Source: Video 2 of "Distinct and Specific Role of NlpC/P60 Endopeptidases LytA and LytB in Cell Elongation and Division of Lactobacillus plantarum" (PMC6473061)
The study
The authors study four NlpC/P60 endopeptidases (LytA, LytB, LytC, LytD), enzymes predicted to cut the peptide side chains of cell-wall peptidoglycan in the bacterium L. plantarum. They switch off or delete the genes singly or in pairs and examine growth, cell shape and division.

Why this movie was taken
It follows live cells of the conditional lytA mutant (strain MCD202, made in NZ7100), in which the chromosomal lytA gene is under a nisin-inducible promoter. Cells were cultured overnight with nisin, then placed on an MRS-medium agarose pad without nisin (N0), so that LytA is progressively depleted during filming. The companion Movie 1 shows the wild type. Single panel, greyscale, seemingly phase contrast (cells dark, surroundings lighter with bright halos); no fluorescent marker is apparent. Pads were kept at 30 °C, 100× objective. No clock or scale bar is visible in the supplied frames; the frame interval and duration are not stated.

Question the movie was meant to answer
How do cell shape, growth and division proceed over successive generations once the lytA inducer is removed, compared with the wild type?

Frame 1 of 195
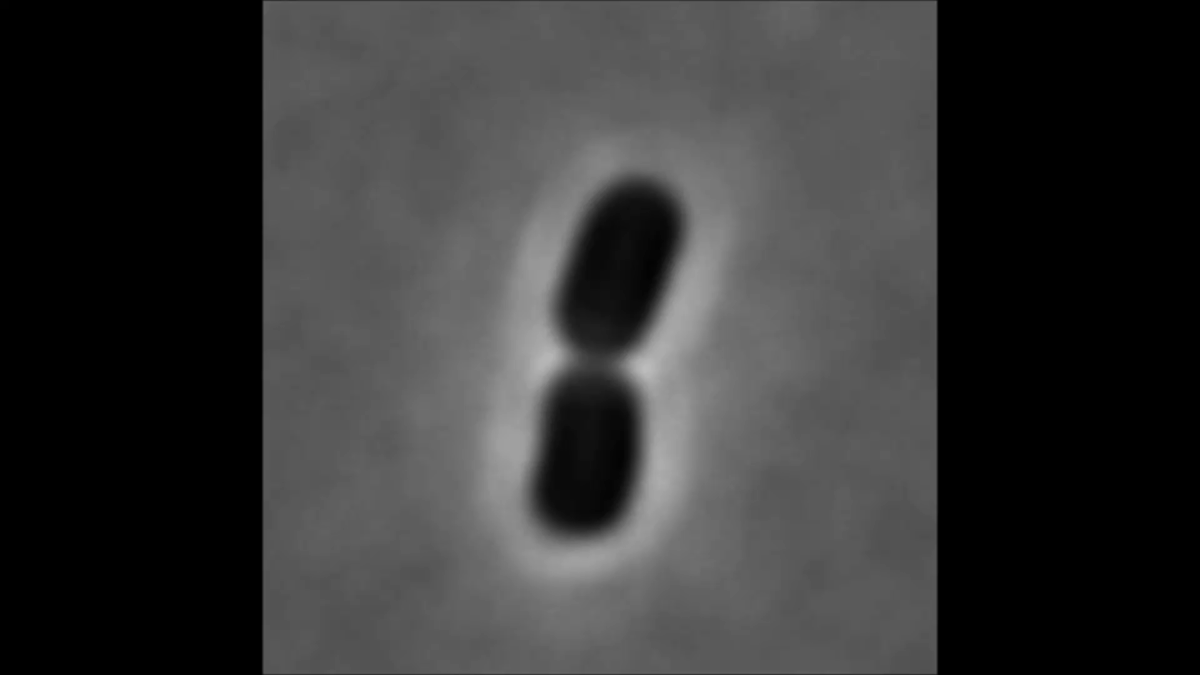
These two *Lactobacillus plantarum* cells are still short, regular rods, probably because LytA made during overnight culture with nisin remains in their walls. Each has roughly parallel flanks and rounded ends, a little uneven in the lower cell. They are sisters, or nearly separated daughters, joined end to end at a deep constriction. The grey bridge there suggests that the septum is complete or nearly so and that the new poles are still attached, though phase contrast cannot show whether the cytoplasms are already sealed off. The slight angle between the cells fits a narrow, flexible junction.

A Gram-positive rod holds its turgor inside a thick mesh of glycan strands cross-linked by peptides. In rods generally, synthases insert new material along the sidewall and at the septum, while hydrolases cut old bonds so that the wall can expand and daughters can part. LytA is predicted to be one of these peptide-cutting enzymes.

With no nisin in the pad, new lytA expression should fall, and existing enzyme should be diluted by growth and lost by turnover. The experiment therefore asks which fails first as LytA runs out: elongation, rod shape, septum placement or daughter separation. This frame is the starting point, with no clear depletion defect yet.

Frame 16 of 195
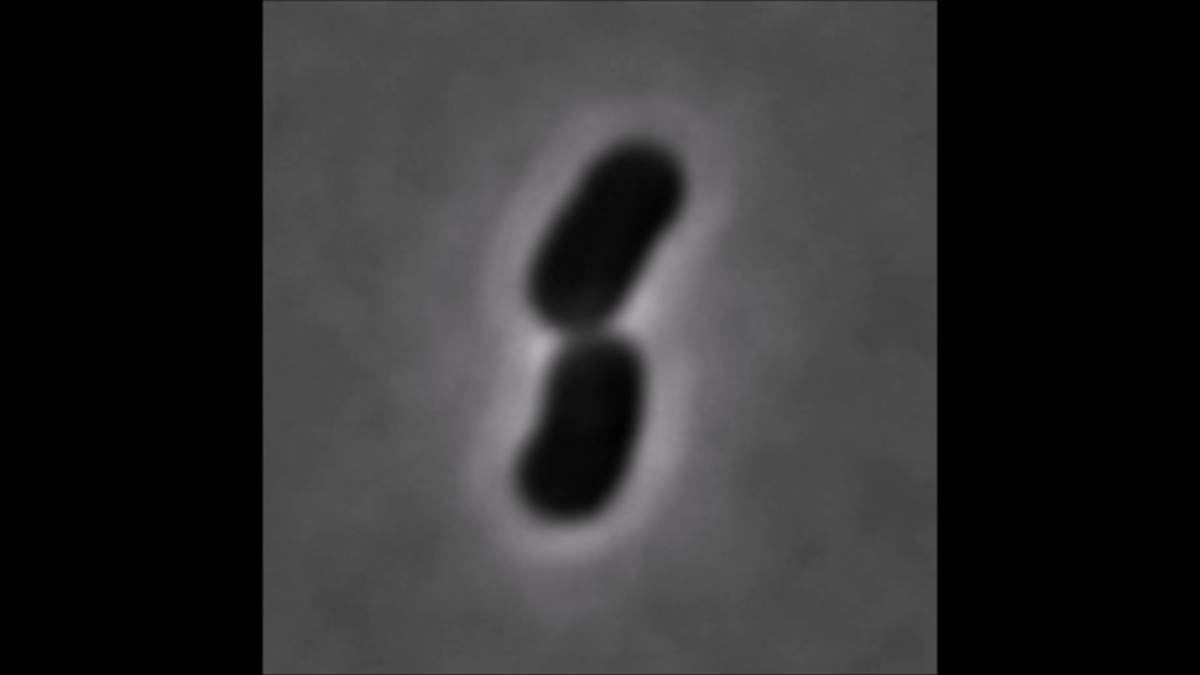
Both sisters are growing, but some of the new wall is going in unevenly. Each cell has lengthened by about 15-20% with no measurable widening, so wall expansion continues and LytA, or other hydrolases, still opens enough bonds for it. Most of the shape change comes late in the interval. The lower cell bends, with a concave flank at mid-length and a fuller outer end, while the upper cell gains a shallow indentation on both flanks slightly outside its middle.

A one-sided bend suggests that one flank is extending faster than the other, which could be an early sign of LytA depletion. The lower cell was already slightly uneven, however, and pad contact could contribute. The paired indentation may instead be the start of a new division site; no septum is visible yet.

The sisters remain attached. Their facing poles have slid slightly out of line and the angle between them has sharpened, as if the junction is yielding as they grow.

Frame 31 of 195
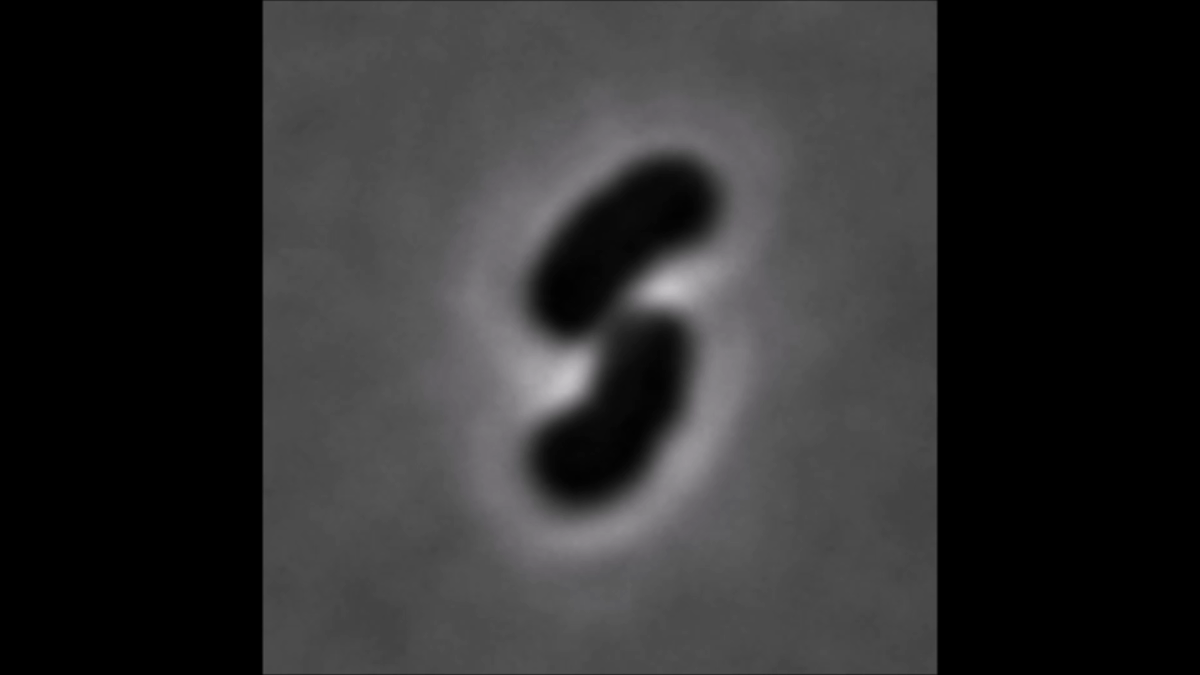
The sisters keep elongating, and their end-to-end junction has largely given way. By halfway through the interval their facing poles have already slipped past each other, and the rest of it presses the lower cell's inner pole against the upper cell's flank. This supports the yielding junction suggested earlier. Leftover LytA or other hydrolases probably opened enough septal wall, while growth against the pad drove the slip. The wild type in the companion movie also slides its daughters side by side as their junction yields, so the slip alone is not a depletion defect. The grey contact could be a remaining wall hinge or simply close packing.

Each cell adds another 10-20% in length along its curve without widening, so sidewall growth still works. Both now bend strongly in an S-shaped pair, each with its concave flank toward its sister's pole. The wild-type sisters stay straight while they slide, so the bending is the more telling change. Depletion may be making wall expansion uneven, but growing while pinned together could bend them too.

The upper cell keeps its shallow notch on the convex flank, and the lower cell now shows a faint one opposite its concavity. These may be early division sites near mid-cell, though no septum is visible.

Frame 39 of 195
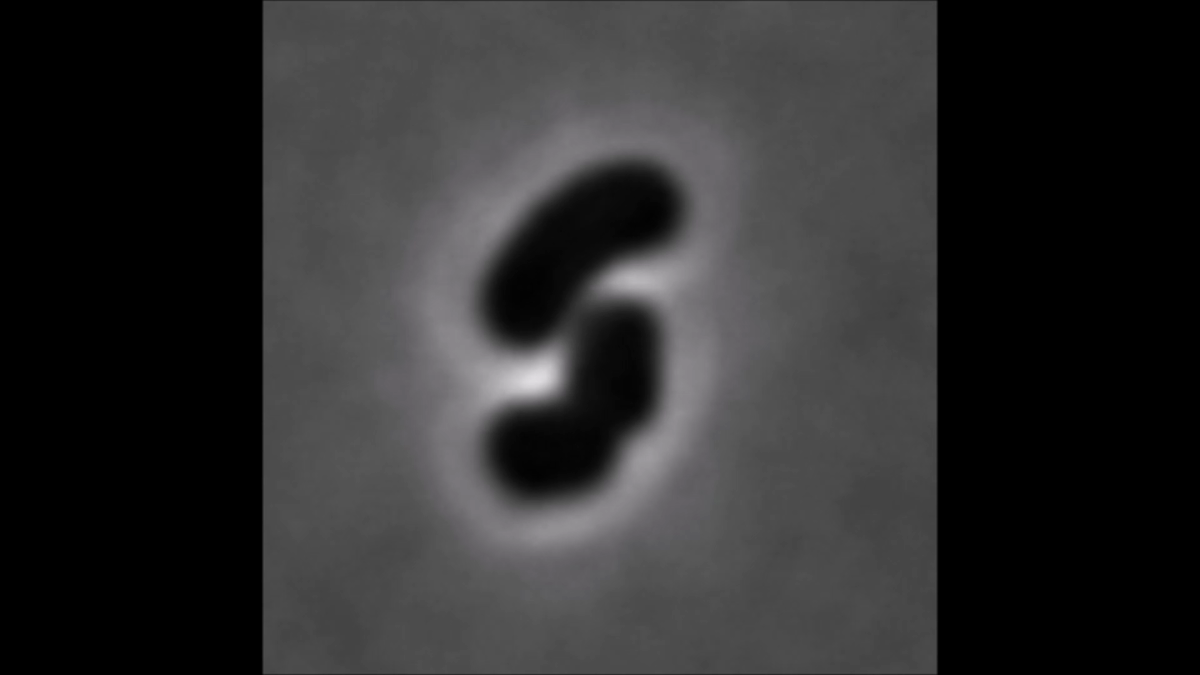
The lower cell is dividing at its bend. The faint notch on its convex flank has sharpened into a cleft opposite the concavity, and the cell has folded there into two straighter arms, so the earlier suggestion of a division site gains support. The two halves are probably separating unevenly: if hydrolases open the septal wall first on the outer side, turgor would swing the halves around the wall still joined on the inner side. The join is still broad and dark, so septum completion cannot be judged. Some of the bend I attributed to uneven sidewall growth probably belongs to this division.

The upper cell lengthens slightly and curves more, but its notch has smoothed away, which weakens my reading of it as a division site. The sisters are therefore out of step. Their grey contact persists and may still constrain both. Division has begun without nisin, perhaps using leftover LytA or other hydrolases; its lopsidedness could be an early depletion effect.

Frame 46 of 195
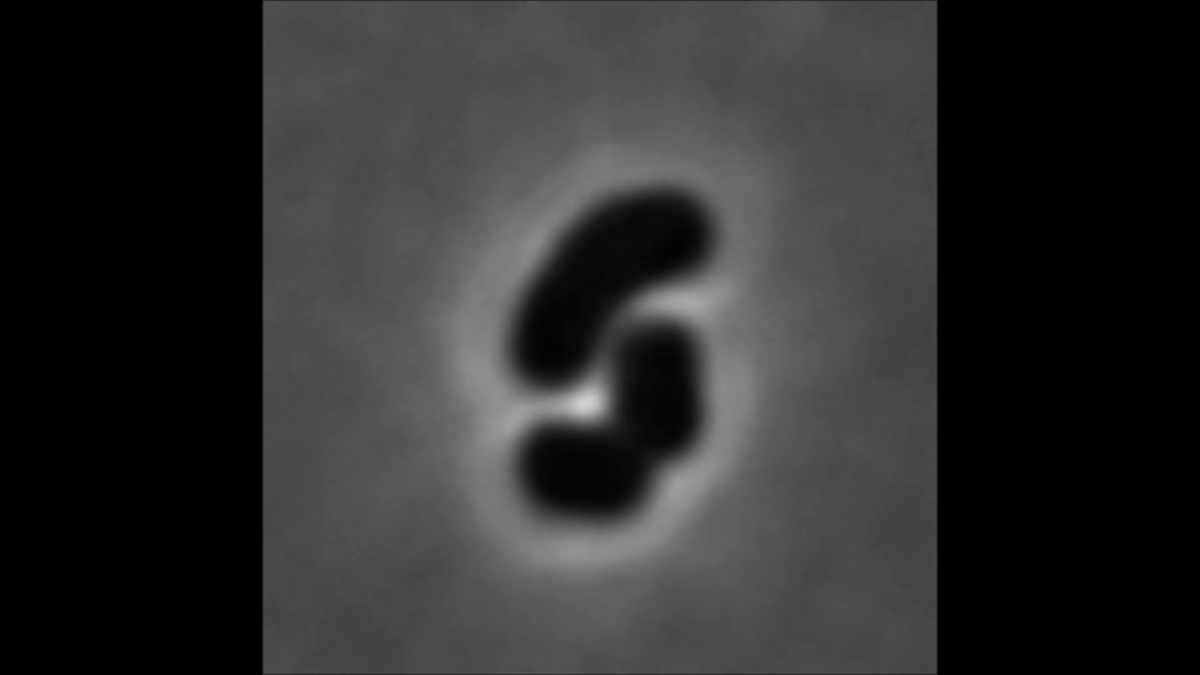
The lower cell has probably finished its septum, and its two halves are now being shaped into separate daughters. Each half has become a short, stubby rod with a rounding new pole, and a slightly paler seam crosses the formerly dark join, although phase contrast cannot prove that the cytoplasms are sealed off. The daughters are similar in length, so septum placement near mid-cell still works.

The outer daughter has swung further inward, bringing its free pole closer to the upper cell, while the new poles remain joined. This supports hinge-like splitting: hydrolases probably cut the outer side of the septal wall first, and turgor rounds the freed wall while the uncut part holds. Leftover LytA or another hydrolase could be responsible, and pressure from the neighbouring cell may add to the swing.

The upper cell lengthens by only a few percent and curves slightly more, still without a constriction. It therefore lags its sister in division, but that alone does not show a depletion defect.

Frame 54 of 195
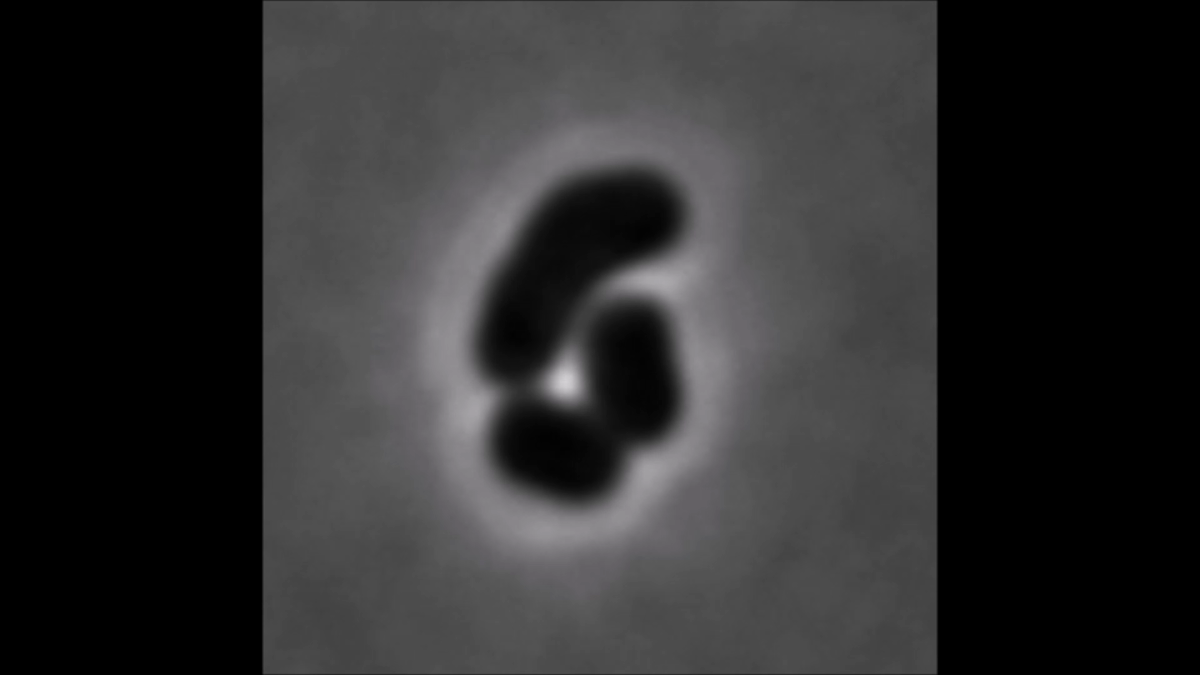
The two new daughters keep folding around their join. Their axes close by a further 20° or so, until the outer daughter's free pole meets the upper cell's inner pole, and the three cells now enclose a small pocket of medium. Their new poles have rounded a little more and the seam is paler, which strengthens the case for a completed septum. The still-attached inner edge fits a remaining wall hinge: hydrolases probably keep opening the outer side while turgor bulges the freed wall into poles. Whether LytA contributes is unknown, and adhesion or crowding could help hold the cells together.

Elongation goes on alongside the turning, but unequally: the inner daughter lengthens by about 5%, the outer one by only about 2%. The inner daughter therefore shows no pause in growth after division, while part of the outer one's new wall may be going into its rounding pole. The upper cell lengthens by somewhat more, stays bent and shows a slight flattening on its convex flank, without a convincing constriction. It therefore still lags in division, while contact at both its inner pole and concave flank may add to its bending.

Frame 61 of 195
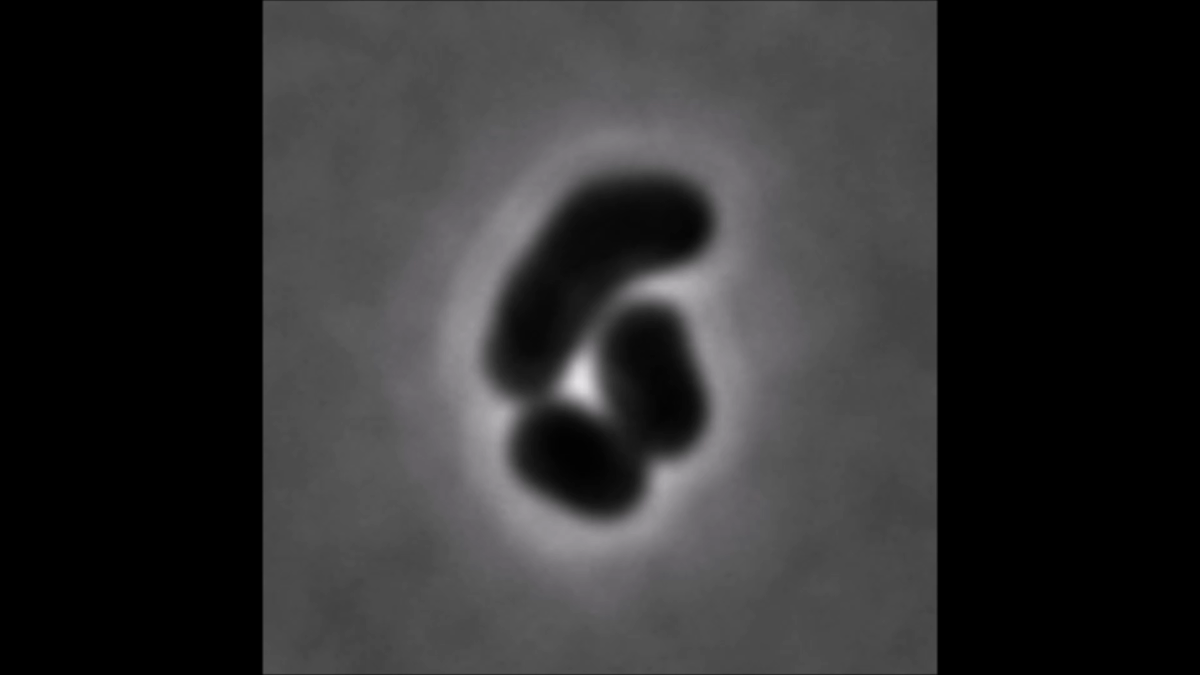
Growth and folding now proceed together. The inner daughter and the upper cell each lengthen by roughly 5% without widening, and the outer daughter by only 1-2%. Sidewalls are still expanding, and either leftover LytA or other hydrolases can support this.

The lower daughters go on closing around their join: their axes turn toward each other in opposite senses, by about 7° each, and the angle between them falls by roughly 13-15°, a little less than before. The outer daughter's free pole stays against the upper cell's inner pole, so that contact has not stopped the folding. The pocket of medium becomes taller and narrower and reaches slightly into the inner side of the seam, hinting that the wall or contact there is loosening, though a narrow hinge or simple adhesion could still hold the pair.

The upper cell bends a little more, its outer arm curving over the inner daughter. Its shallow flank flattening has not deepened, so it has elongated through its sisters' division without a clear constriction of its own. Delayed division from LytA loss is possible, but ordinary cell-to-cell variation would also explain it.

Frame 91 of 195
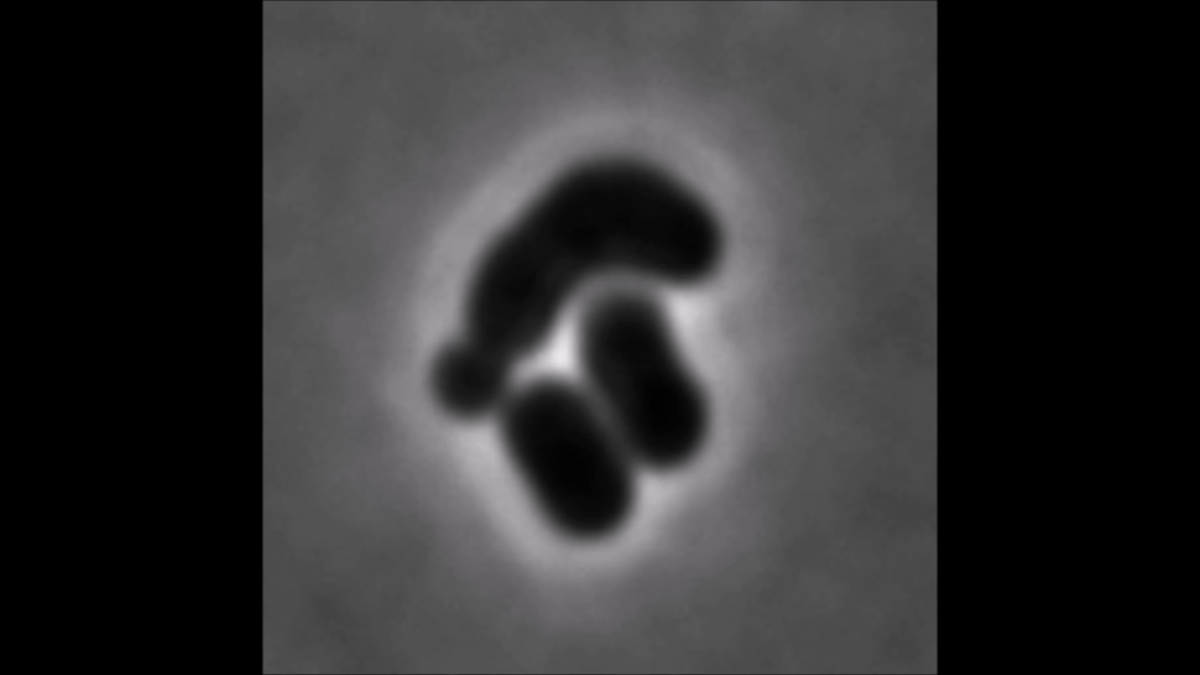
The upper cell is now pinching off a small, round compartment close to its inner pole, the clearest sign so far of misplaced division. A slight shoulder there becomes a waist on both flanks and then steadily deepens, leaving a sphere only about two-thirds to three-quarters of a cell width across. The two-sided pinch favours division near the pole over a bulge of weakened wall, but septum closure and DNA content cannot be seen. LytA loss may disturb the wall cues or remodelling that guide the division machinery; septa are frequently misplaced in cells lacking LytA (PMC3533731), though a chance minicell is possible. So mid-cell placement, sound in the lower cell's division, does not hold in its sister. A shallow dent on the convex flank may be a second site.

The lower daughters lengthen by about 15-20% without obvious widening, so sidewall growth persists. Their folding continues steadily: the angle between them falls from about 50° to under 10°, mostly because the outer daughter swings, until they lie nearly parallel. A paler gap opens between them, so the wall hinge has weakened further or broken.

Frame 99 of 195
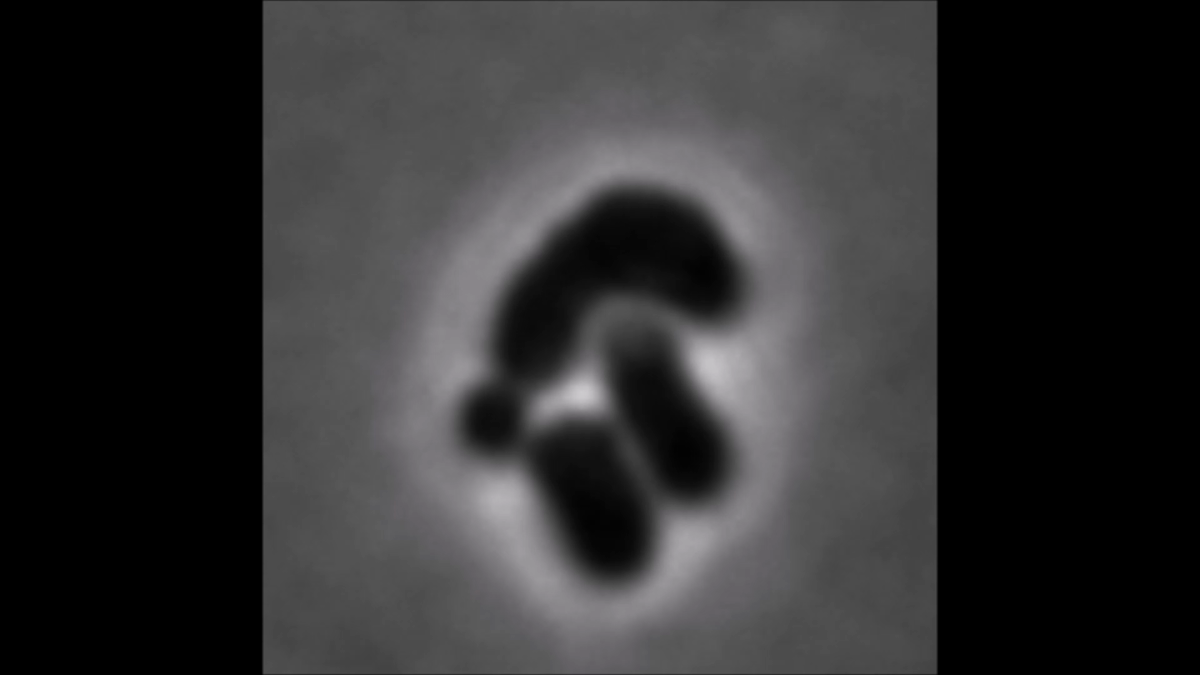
The upper cell has nearly finished pinching off its small polar compartment. The waist narrows to a thin, slightly greyer junction and the sphere stands out more clearly, which strengthens the case for a misplaced septum over a bulge of weakened wall. The sphere does not visibly enlarge. It could be a minicell with little or no chromosome, although cells of a complete lytA mutant all kept DNA in fixed-time staining (PMC3533731), and the interval is short. Some hydrolase activity, from leftover LytA or another enzyme, probably still opens this septal wall.

The rest of the upper cell bends further, its outer arm curving down around the inner daughter, while the shallow dent on its convex flank stays shallow. The outer daughter lengthens by roughly 5%. The inner daughter's growth is hard to read, because its pole under the arch turns paler and narrower, probably tilting out of focus as growth wedges it against the upper cell; its body stays dark, which argues against lysis. Confinement may therefore add to the upper cell's bending, alongside any wall defect from LytA loss.

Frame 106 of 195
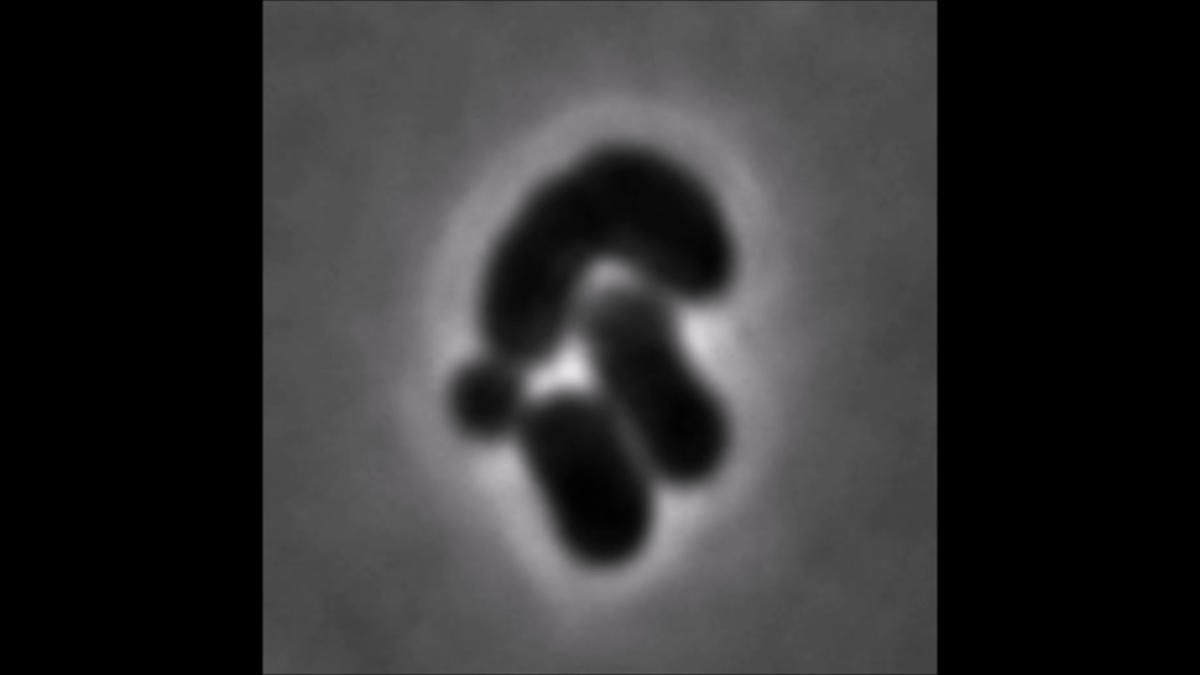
The upper cell is probably preparing a second division, near the middle of its remaining body. Its smooth arch is becoming two straighter arms: the inner side sharpens into a narrow angle while the shallow dent persists on the convex flank, roughly opposite. If the two mark one division site, the cell can still place a septum centrally after the misplaced polar one. No seam crosses the dark body yet, so uneven sidewall growth could also explain the fold.

The inner daughter's pole has darkened and broadened again, which supports the out-of-focus tilt over lysis. Both daughters lengthen by a few percent, so wall expansion persists. A small pocket of medium now separates that pole from the crest of the arch, so direct pushing there cannot be the only cause of bending, though the daughter still touches the outer arm.

The polar sphere stays attached and barely changes in size. Its septal wall has not fully parted, probably because hydrolysis there is slow or incomplete.

